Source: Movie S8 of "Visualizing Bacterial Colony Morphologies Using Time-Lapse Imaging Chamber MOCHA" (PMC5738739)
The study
The authors build a humidified chamber, with a double-decker glass petri dish in which a paper wick carries water from the lower dish to the agar above, and use it to film microbial growth at the scale of whole colonies over long periods.

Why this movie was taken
It is the example of neighbouring Streptomyces, bacteria known to communicate by chemical signals. An overnight culture of S. coelicolor was spotted on the left of each of three pairs; on the right are S. viridochromogenes (top), S. albus (middle) and Streptomyces SPB74 (bottom). The paper describes no other spots on the plate. The medium given for Streptomyces is ISP2 agar. The view is from above with an ordinary colour camera; there are no fluorescent markers, so colours are those of the agar and colonies. Tape and foil cover the wick at the top edge. A timer (display turned sideways) and a thermometer lie beside the dish. The general methods give one picture every 10 min; the total duration is not stated in the text. No scale bar.

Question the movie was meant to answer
How do the colonies grow, and does the appearance of either member of a pair change over time next to its neighbour, and where?

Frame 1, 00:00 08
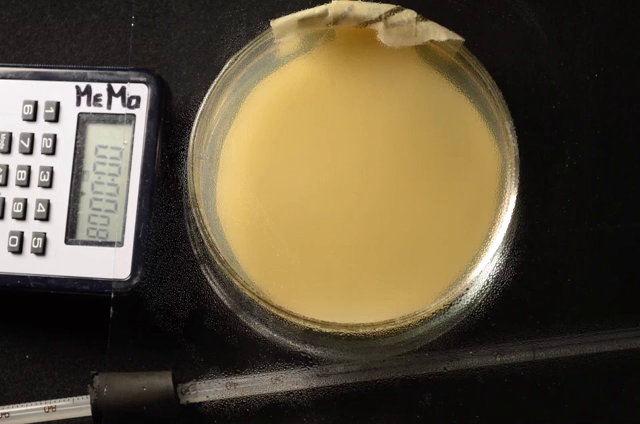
Six Streptomyces inocula should be sitting on this agar as three facing pairs, S. coelicolor on the left of each, with S. viridochromogenes, S. albus and strain SPB74 as partners. Streptomyces are filamentous bacteria: hyphae extend at their tips and branch, digesting the medium with secreted enzymes and building a substrate mycelium that grips the agar. In well-studied strains, older or nutrient-limited colonies raise water-repellent aerial hyphae, which divide into chains of spores and make the surface look powdery. Antibiotic and pigment production usually starts around this switch; S. coelicolor is known for red prodiginines and the blue, pH-sensitive actinorhodin.

Neighbours can shift that programme through diffusing antibiotics, siderophores, signalling molecules, or competition for nutrients and iron. The pairs test whether pigment or aerial growth changes, and whether it does so first on the side facing the partner. Without solitary colonies on the plate, a colony's far side is the main internal comparison.

At eight seconds on the timer, the agar is uniformly pale, with no colony, pigment or aerial growth. The inoculated cells are presumably there, probably as mycelial fragments since they came from an overnight culture, but their biomass is too thin to see. The bare medium therefore gives the baseline for later growth and secreted colour.

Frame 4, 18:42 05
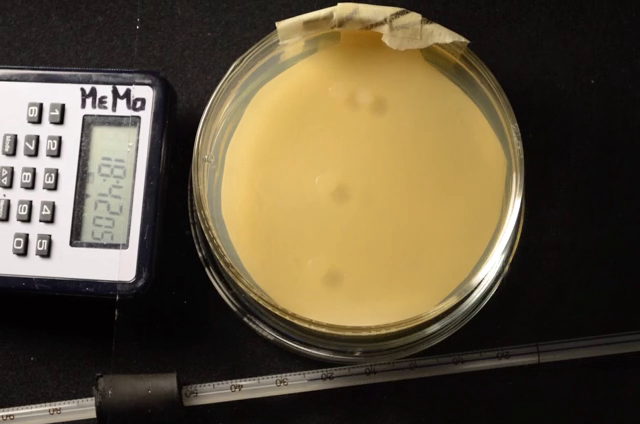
By nearly 19 hours the inocula have become visible colonies, probably young substrate mycelium: hyphae extending at their tips and branching until the biomass is dense enough to scatter or block light. Both members of the top pair show, but only one spot each in the middle and bottom pairs. These two line up best with the left member of the top pair, so they are probably S. coelicolor, with S. albus and SPB74 still too thin to see. That lag could reflect slower growth, a lighter inoculum or poorer contrast, and inhibition by the neighbour cannot be inferred yet.

Each dark disc sits to the same side of a faint, pale patch or rim, so it is probably the colony's shadow in the agar rather than secreted pigment. I see no coloured halo, powdery aerial growth or difference between facing and far sides. The colonies are apparently still in vegetative growth, before any visible interaction.

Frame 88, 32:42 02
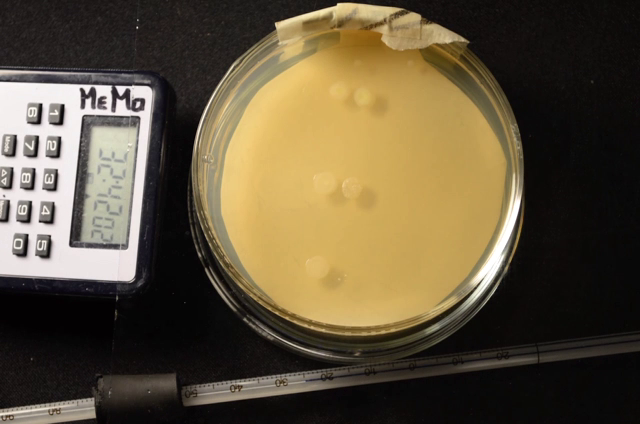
The mycelia are thickening faster than they are spreading, as branching hyphae fill the inoculated areas with biomass. The late middle colony, S. albus, first shows as a faint shadow at about 23 hours and is a distinct pale disc by 32:42, so it was delayed rather than blocked beside S. coelicolor. Its uneven outline may come from merging microcolonies. It and S. viridochromogenes brighten most in the last few hours. Denser substrate mycelium could explain this, as could the first aerial hyphae, but no powdery surface is resolved.

SPB74 still has no continuous colony. Only a few bright specks lie beside its S. coelicolor neighbour, possibly microcolonies from sparse founders; poor viability or inhibition by the neighbour remain alternatives.

The second middle colony brings its own offset dark disc, which strengthens the shadow interpretation. None of the colonies shows secreted pigment or a clear difference between facing and far sides, so no neighbour effect is evident yet.

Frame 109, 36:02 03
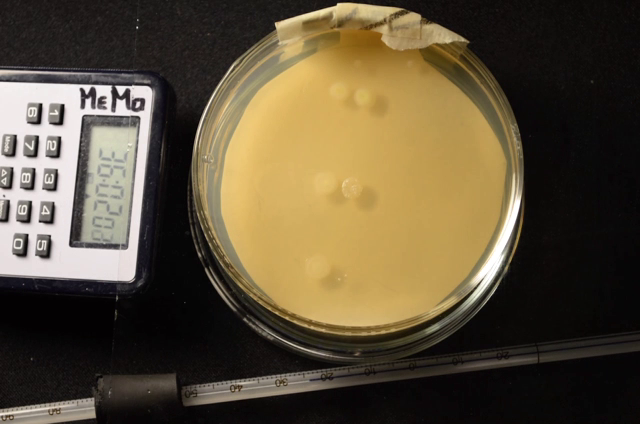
The established colonies are now changing mainly in texture and density, with almost no outward spread over these three hours. S. albus changes most clearly: its disc becomes more granular, with pale flecks across it rather than only on the side facing S. coelicolor. Branching hyphae are probably thickening into a rough, folded mycelium, perhaps still built from merged microcolonies. The first aerial tufts could also scatter light this way, but individual hyphae and spores cannot be resolved.

S. viridochromogenes looks slightly yellower and stays compact, which could be denser mycelium or early pigment held within the colony; no colour spreads into the agar. The S. coelicolor colonies remain smooth and pale, with no sign of red or blue antibiotic pigments. The shiny margins of its lower two colonies fade, but changing surface moisture or lid condensation could explain that.

SPB74 remains no more than a few specks. No colony yet differs convincingly between its facing and far sides.

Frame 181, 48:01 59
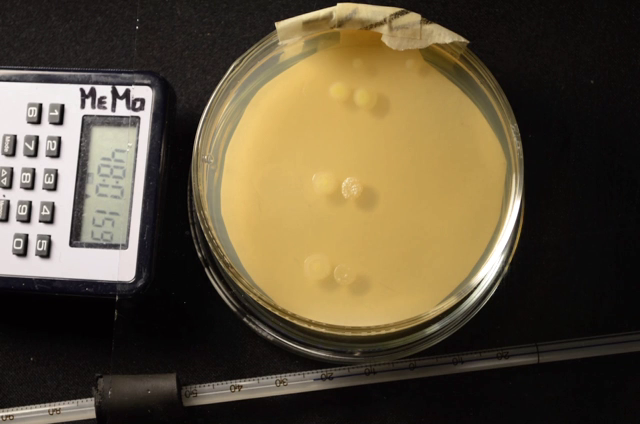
SPB74 has now built a colony of its own, so it was delayed rather than blocked beside S. coelicolor. Its shadow emerges at about 40 hours, the disc fills in from roughly 44 hours, and by 48 hours a pale mycelium with a distinct rim replaces the few specks. Sparse founders branching and merging would explain this, as would slow recovery or temporary inhibition; no solitary SPB74 is available to separate them.

S. coelicolor looks yellower in all three pairs, most clearly at the centre of the colony beside SPB74. This probably reflects denser, older mycelium or early pigment held inside it, and its occurrence with every partner argues against a partner-specific response. S. albus becomes brighter and more wrinkled, while S. viridochromogenes broadens slightly.

The bright outer margin of the middle S. coelicolor faces away from S. albus, but similar rims faded earlier, so wetness or lighting is likelier than signalling. No red or blue pigment spreads into the agar.

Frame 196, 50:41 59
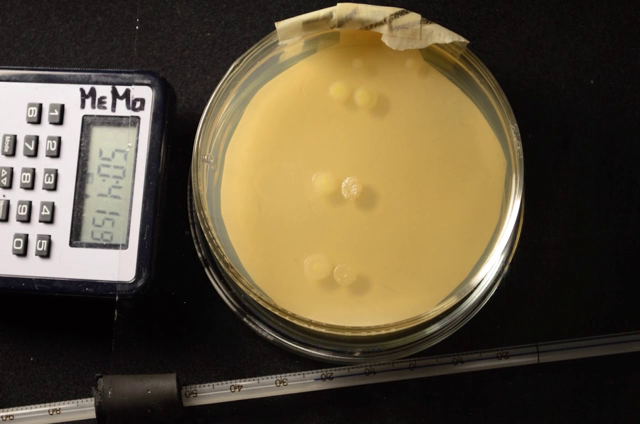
The colonies hold almost the same form over these 2 h 40 min, so any growth is mostly too slow to see at this scale. The clearest hint of change is in SPB74, whose centre looks slightly fuller and yellower inside its rim. Its hyphae are probably still branching into the gaps between founder microcolonies, as expected of the youngest mycelium here, though the difference is small.

S. albus stays bright and wrinkled across its whole disc, and S. viridochromogenes and the three S. coelicolor colonies keep their size and yellow tone. The narrow gaps within pairs do not visibly close. That could mean slow radial growth or local nutrient depletion; it is not evidence of inhibition, because the outward-facing margins are equally still.

No red or blue pigment, clearly powdery aerial growth or difference specific to the facing sides has appeared. Slow changes inside the mycelium, including early antibiotic synthesis, would not show here.

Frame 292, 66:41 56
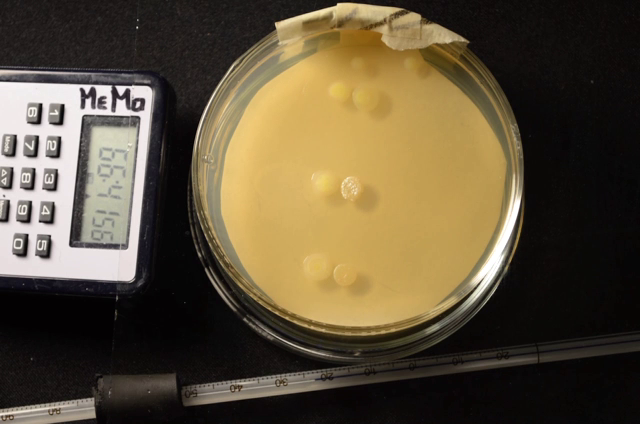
S. viridochromogenes is now the clearest spreader. Over 16 hours its smooth disc widens and almost closes the gap to S. coelicolor, so tip extension at its margin continues with no visible zone of inhibition. SPB74 becomes more even and opaque with little widening, as expected if branching hyphae fill the spaces between founder microcolonies. S. albus keeps its wrinkled form.

The middle S. coelicolor yellows gradually, with the stronger tone toward S. albus and a paler crescent on its far side. This is a possible neighbour effect, but the colony was already lopsided, so uneven biomass or surface wetness could explain it. No red or blue pigment or clearly powdery aerial growth appears.

Two small pale spots near the wick, faint earlier and not mentioned in my previous notes, have become more distinct. The shadow beside at least one suggests raised growth, probably stray inoculum or contaminants; their identity is unknown, and they could be additional neighbours for the top pair.

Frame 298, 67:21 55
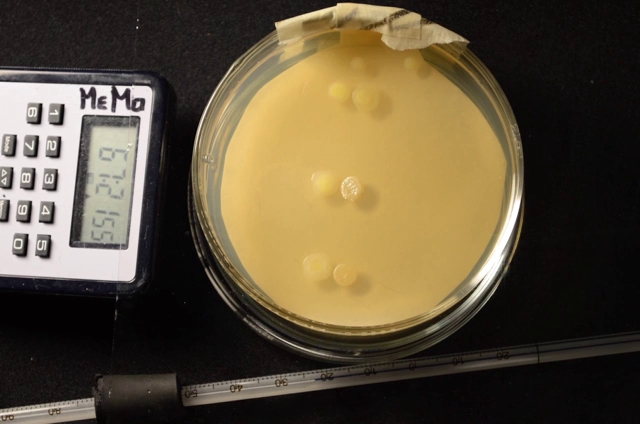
None of the six colonies visibly changes over these 40 minutes, which fits the slow pace of mycelial growth at this scale. S. viridochromogenes needed about 16 hours to widen noticeably, so its hyphal tips could still be extending at the same rate without a visible shift in its margin. Its narrow boundary with S. coelicolor looks the same, so this interval shows neither contact nor a halt to growth.

The middle S. coelicolor keeps its yellower side toward S. albus and its pale crescent on the far side. The asymmetry is therefore steady rather than a momentary lighting change, but its persistence does not separate a response to S. albus from uneven biomass or a lasting wet edge. S. albus remains wrinkled and SPB74 a compact disc. No red or blue pigment or clearly powdery aerial growth appears, though gene expression and metabolite secretion could be changing unseen.

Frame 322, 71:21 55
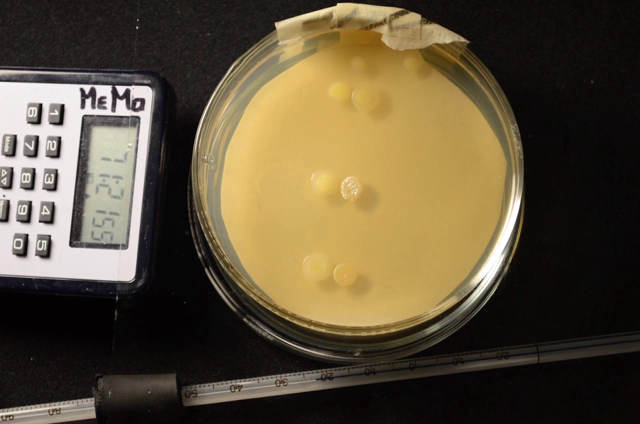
The colonies remain in a slow phase of development, with no measurable spread in four hours. The clearest hint of change is in the S. coelicolor beside SPB74, where a small yellow centre stands out slightly more against a paler, more translucent surround. The oldest, densest mycelium is probably at the centre, where nutrients run down first and yellow metabolites could accumulate inside the hyphae. The thinner periphery would show more agar through it. A wetter surface could exaggerate this contrast, so it is only weak evidence for pigment production.

The yellow area of the middle S. coelicolor now looks closer to its centre than to its S. albus-facing edge, which weakens the neighbour-effect reading I raised earlier. S. viridochromogenes still sits almost against its partner without a visible clearing or merger. S. albus stays wrinkled and SPB74 compact. No red or blue pigment or clearly powdery aerial growth appears.

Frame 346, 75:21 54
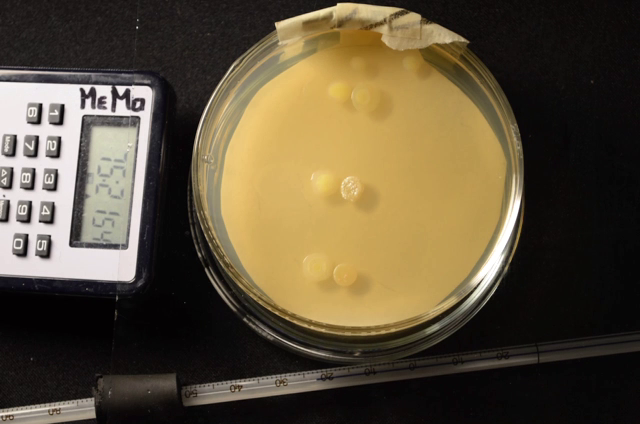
The colonies remain in the same slow phase, with no clear spread or change in pairing over these four hours. The one hint of new structure is in S. viridochromogenes, whose smooth disc now shows a faint inner ring separating its centre from a paler margin. That would fit older, denser mycelium in the middle and younger hyphae at the edge, where this colony did its recent spreading, and the first aerial hyphae could also alter the surface this way. The ring stands out only at the end of the interval, so a change in surface wetness is just as possible until it persists. It runs around the colony rather than marking the side toward S. coelicolor, so it does not suggest a neighbour effect.

S. coelicolor keeps its yellow centres with all three partners, S. albus stays wrinkled, and SPB74 stays compact. No red or blue pigment or clearly powdery surface appears.

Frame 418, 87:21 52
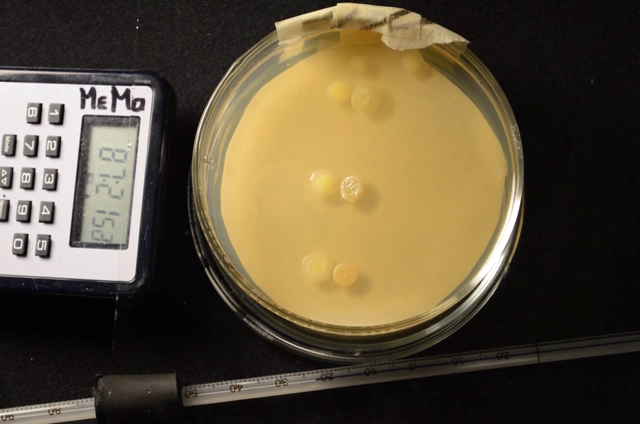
The colonies now seem to be maturing internally rather than expanding: over 12 hours the six margins barely move. S. viridochromogenes keeps its inner ring, which is more sharply defined by 87 hours, so the zoning is less likely to be the momentary wetness I allowed for earlier. It probably separates older, nutrient-limited mycelium from younger hyphae, or marks a change in surface relief; early aerial growth is possible, but no powdery surface is resolved. The ring shows no clear bias toward S. coelicolor.

The S. coelicolor of the top pair gives the first hint of a facing-side change. In the last few hours its yellow begins to turn amber along the side next to S. viridochromogenes, while its far side stays yellow. The S. coelicolor beside SPB74 shows no such drift, so a general change in lighting is unlikely. Metabolites from the partner, or nutrients running down first in the shared strip of agar, could do this, but the tint is still faint.

S. albus stays wrinkled and SPB74 compact. No clearing opens between partners, and no red or blue pigment enters the agar.

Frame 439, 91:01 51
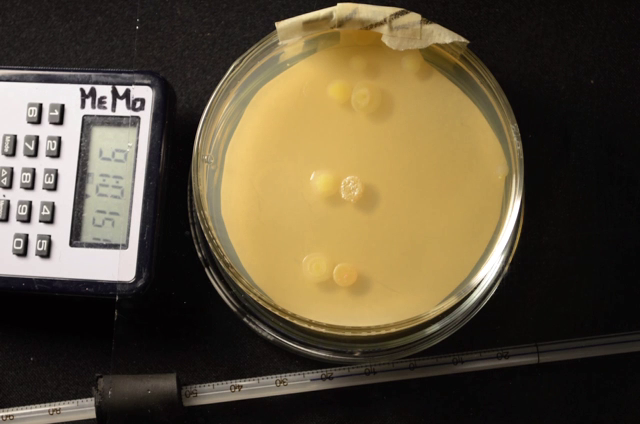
The S. coelicolor beside S. viridochromogenes is turning from yellow to amber on the side facing its partner. Over these 3 h 40 min the tint becomes more distinct along the contact-side edge and starts to reach inward, while the far side keeps its clear yellow. The colony beside SPB74 does not drift the same way, so the change belongs to this colony rather than to the lamp. A switch in the metabolites held in the mycelium, or ageing of hyphae where the neighbours draw on the same nutrients, would fit; the frames do not separate them.

Elsewhere the colonies mature in place, with no margin advancing and no gap closing. The S. coelicolor beside SPB74 shows a yellow centre inside a paler ring, and S. viridochromogenes keeps its inner ring and central relief; neither zoning is biased toward the facing side, so age and nutrient gradients within each mycelium are the likelier cause.

SPB74 has a warmer, more orange tone than the other colonies, possibly a retained pigment of its own. The middle S. coelicolor and wrinkled S. albus are unchanged apart from varying glints. No red or blue pigment enters the agar, and no powdery aerial growth is resolved.

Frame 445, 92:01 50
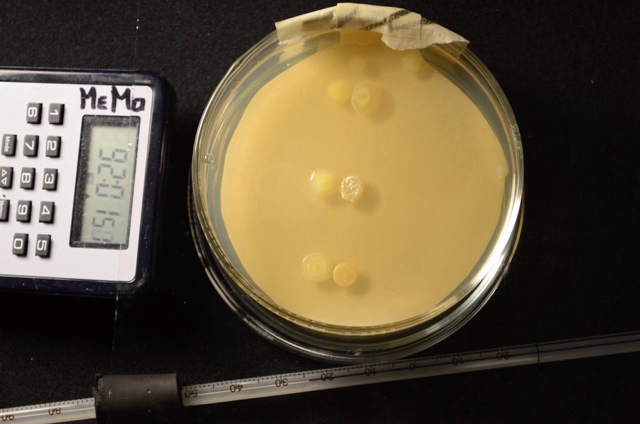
None of the six colonies visibly changes in this hour, as expected for mycelia whose margins have moved little since about 67 hours. Hyphal tips could still be extending or branching inside the colonies, but an hour of such growth is too small to see at this scale.

The internal patterns simply persist. S. viridochromogenes keeps its inner ring, the S. coelicolor beside SPB74 keeps its yellow centre and paler surround, and SPB74 stays orange without deepening. That stability favours lasting differences in mycelial density, age or retained pigment over passing wetness, but it doesn't tell them apart, and it gives no support to my suggestion that SPB74's tone was strengthening.

The amber tint also persists on the side of the top S. coelicolor facing S. viridochromogenes, against a yellow far side, so it is not a momentary glint. No other colony shows a comparable new contrast between its sides, and no red or blue pigment reaches the agar.

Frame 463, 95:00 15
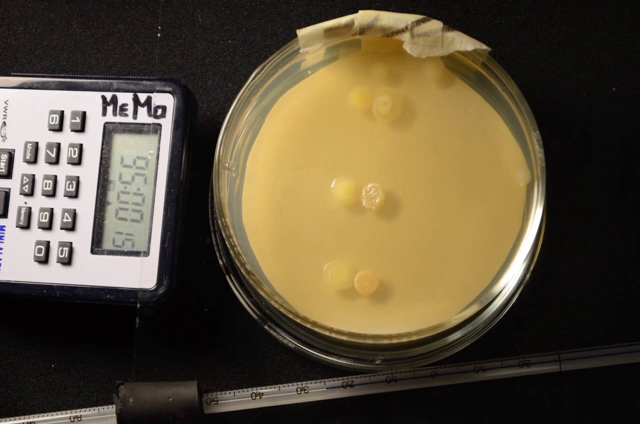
The mycelia remain in their slow, mature phase at the margins, with no measurable spread over these three hours and no gap closing or clearing between partners. Inside the top S. coelicolor, however, amber continues to replace yellow, moving from the side next to S. viridochromogenes toward the centre while the far side stays yellow. This advance is already present before the setup shifts position, just before 95 hours, so it is not produced by the move; other small differences in tone and glint that appear with it are not safe evidence of development.

The shift does help with one question. The pale ring in the S. coelicolor beside SPB74 weakens and the central pattern of S. viridochromogenes looks different, both only once the view changes. Part of that zoning is therefore probably surface relief or moisture catching the light, which makes my earlier reading of it as age, density or pigment zones less secure. The yellow of the other two S. coelicolor colonies, the orange of SPB74 and the wrinkled surface of S. albus all survive the move, so they are more likely lasting colony traits.

No red or blue pigment or powdery aerial growth appears.

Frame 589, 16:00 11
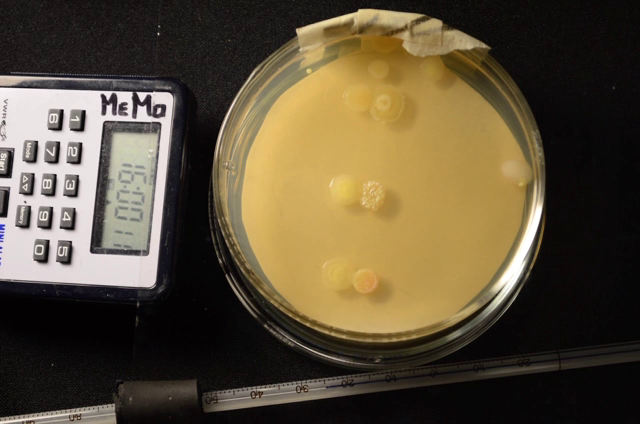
The S. coelicolor of the top pair has turned from yellow to amber and resumed spreading (the timer passed 100 h and restarted, so this is about 116 h). The colour change began beside S. viridochromogenes, passes the colony centre at about 97 h and reaches its far half by about 99 h; the margin then widens and the colony meets its partner with no clearing. A metabolic switch accompanying renewed growth would fit. The yellow could be coelimycin, an early S. coelicolor product (PMC6667686), though nothing here identifies it. From about 112–114 h the S. coelicolor beside SPB74 begins the same change, again on its partner's side. All partners lie on the same side, away from the lamp, so proximity is suggestive, not proven.

S. viridochromogenes shows a clearer ring and pale centre around a broader margin, which partly restores my reading of real zoning. SPB74 turns pinker, more strongly on the side away from S. coelicolor, which favours retained pigment. S. albus enlarges and coarsens.

A pale growth at the dish edge, barely visible at 95 h, becomes a broad soft disc, outpacing every inoculated colony. It is probably a contaminant and complicates any claim of signalling. No red or blue pigment enters the agar.

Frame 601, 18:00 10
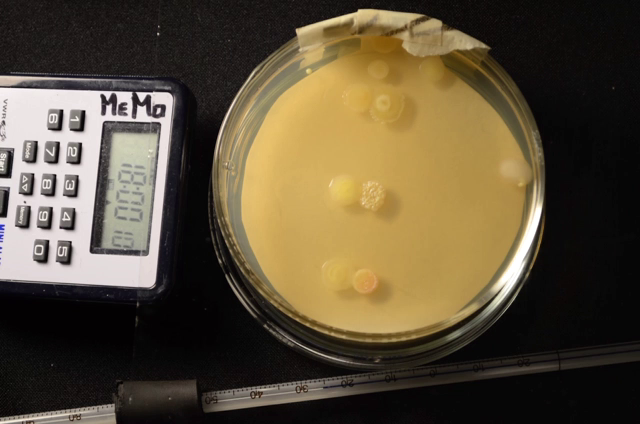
The S. coelicolor beside SPB74 is losing its yellow from the partner's side. Over these two hours (about 118 h if the timer has wrapped once) the dull amber reaches from the SPB74-facing half toward the centre, while the far half is still yellow. This is the change the top S. coelicolor went through about a day earlier, so it is probably a stage that each colony reaches at its own time rather than an effect of one particular partner; why it starts next to the neighbour remains open, with nutrient depletion between the pair and diffusing metabolites both possible.

No colony margin clearly advances. S. coelicolor and S. viridochromogenes stay in contact with no clearing or dark boundary between them, so contact brings no rapid visible inhibition. The three S. coelicolor colonies are of broadly similar width, which weakens my earlier suggestion that the top colony's spread was a response to its partner.

SPB74 keeps its pink-orange tone and paler rim, and S. albus stays wrinkled. The probable contaminant at the dish edge does not measurably enlarge here. No red or blue pigment reaches the agar.

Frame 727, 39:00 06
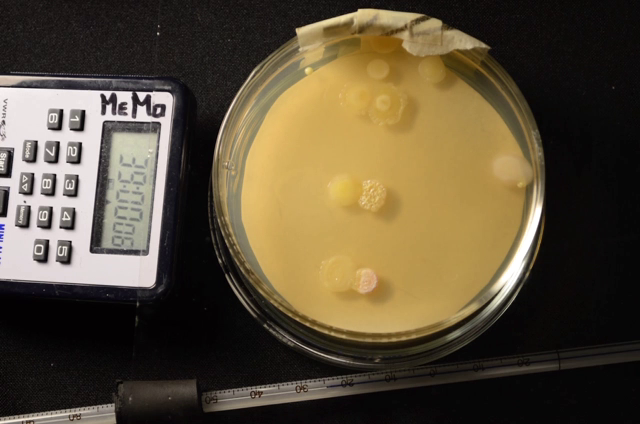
SPB74 is probably entering reproductive development, and not evenly. Over these 21 hours (about 139 h if the timer has wrapped once) its smooth orange disc turns pale and rough, mostly after about 32 h on the display, as aerial hyphae rising over pigmented substrate mycelium would make it; folding or drying remains possible and no spores are resolved. The whitening covers the centre and far side but leaves a strip facing S. coelicolor unwhitened from about 133 h. Aerial growth may be delayed there by diffusing products, nutrient competition or wetness.

The S. coelicolor beside SPB74 finishes losing its yellow, the far half last at about 126 h, then broadens until its margin meets SPB74. That order, colour change before renewed spreading, repeats what the top pair did. The middle S. coelicolor begins to turn amber on its S. albus side only at the end.

S. albus keeps expanding, but its side against S. coelicolor flattens and becomes notched, so growth is held back at the contact or deflected around it.

S. viridochromogenes develops a broader, lobed margin, and the probable contaminant spreads inward. No red or blue pigment surrounds S. coelicolor.

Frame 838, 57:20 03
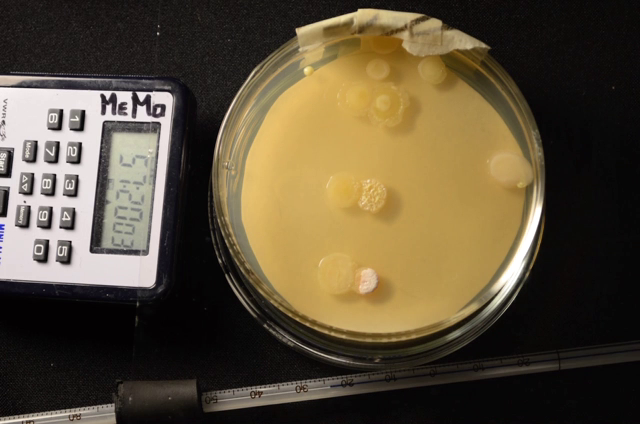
SPB74 is differentiating further and its two sides now contrast strongly. Over these 18 hours (about 157 h if the timer has wrapped once) most of its rough surface turns nearly white, as expected if aerial hyphae are covering pigmented substrate mycelium, though spores remain unresolved. The strip facing S. coelicolor, already left unwhitened, stays bare and from roughly 48 to 54 h on the display turns orange, with a fainter extension toward the lower edge. Since the strip was pale before it coloured, pigment is probably being added there, not just left exposed. Diffusing products or nutrient competition could suppress aerial growth and induce pigment; a wetter contact line is another possibility.

The middle S. coelicolor goes through the yellow-to-amber change seen earlier in its sisters, the side next to S. albus at about 139 h and the far side by about 145 h, and it broadens with a paler margin. All three S. coelicolor colonies have now made this switch, at different times, around renewed spreading.

S. albus enlarges around the notch where it meets S. coelicolor. No red or blue pigment spreads from S. coelicolor.

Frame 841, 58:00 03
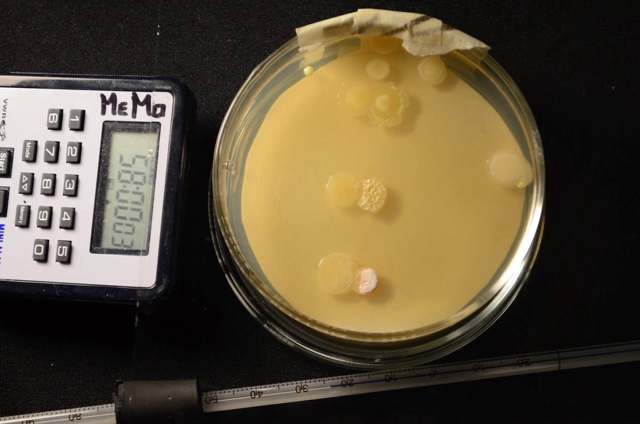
None of the colonies visibly spreads in these 40 minutes (about 158 h if the timer has wrapped once), as expected when mycelial margins need many hours to advance noticeably. SPB74 keeps its white, rough surface. It looks marginally whiter, which would suit aerial hyphae still filling in over pigmented substrate mycelium, but the difference is too small to separate from lighting.

The orange border along the contact with S. coelicolor persists, so it is not a momentary glint. It still also follows the lower edge, away from the direct contact. A general lag in aerial growth at the younger colony margin could therefore explain part of it, alongside local inhibition, pigment induction or wetness from the neighbour.

S. coelicolor stays in contact with all three partners without clearing or visible red or blue pigment. S. albus remains wrinkled, and S. viridochromogenes keeps its lobed margin. Any exchange of metabolites over this interval leaves no new visible trace.

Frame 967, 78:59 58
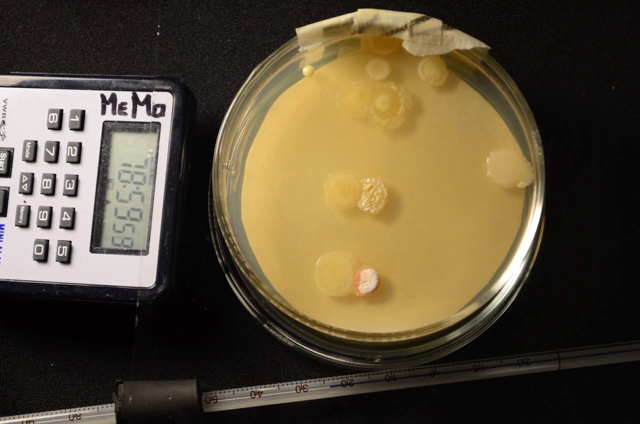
SPB74 now shows the strongest facing-side colour on the plate. Over these 21 hours (about 179 h if the timer has wrapped once), its border along S. coelicolor steadily deepens from orange to orange-red, while the rest stays white and rough, probably under aerial hyphae. The contact side is now much stronger than the lower edge, which weakens my suggestion that a general lag at the colony margin explains the border.

Diffusing products or nutrient competition could be inducing pigment in SPB74, suppressing the aerial hyphae that would hide it, or both. The band lies mostly within SPB74's own outline, but S. coelicolor hyphae at the contact could also make it: on ISP2 agar, S. coelicolor itself produces red pigment beside SPB74, S. albus and S. viridochromogenes (PMC8510531). Here its discs stay amber or pale and the other two contacts free of red, so the red is specific to this pair, though one pair without solitary controls cannot establish signalling.

S. coelicolor broadens slightly, and SPB74's partner becomes smoother and more even. S. albus enlarges further on its free sides, remaining coarse and notched at the contact, and S. viridochromogenes' lobes spread a little.

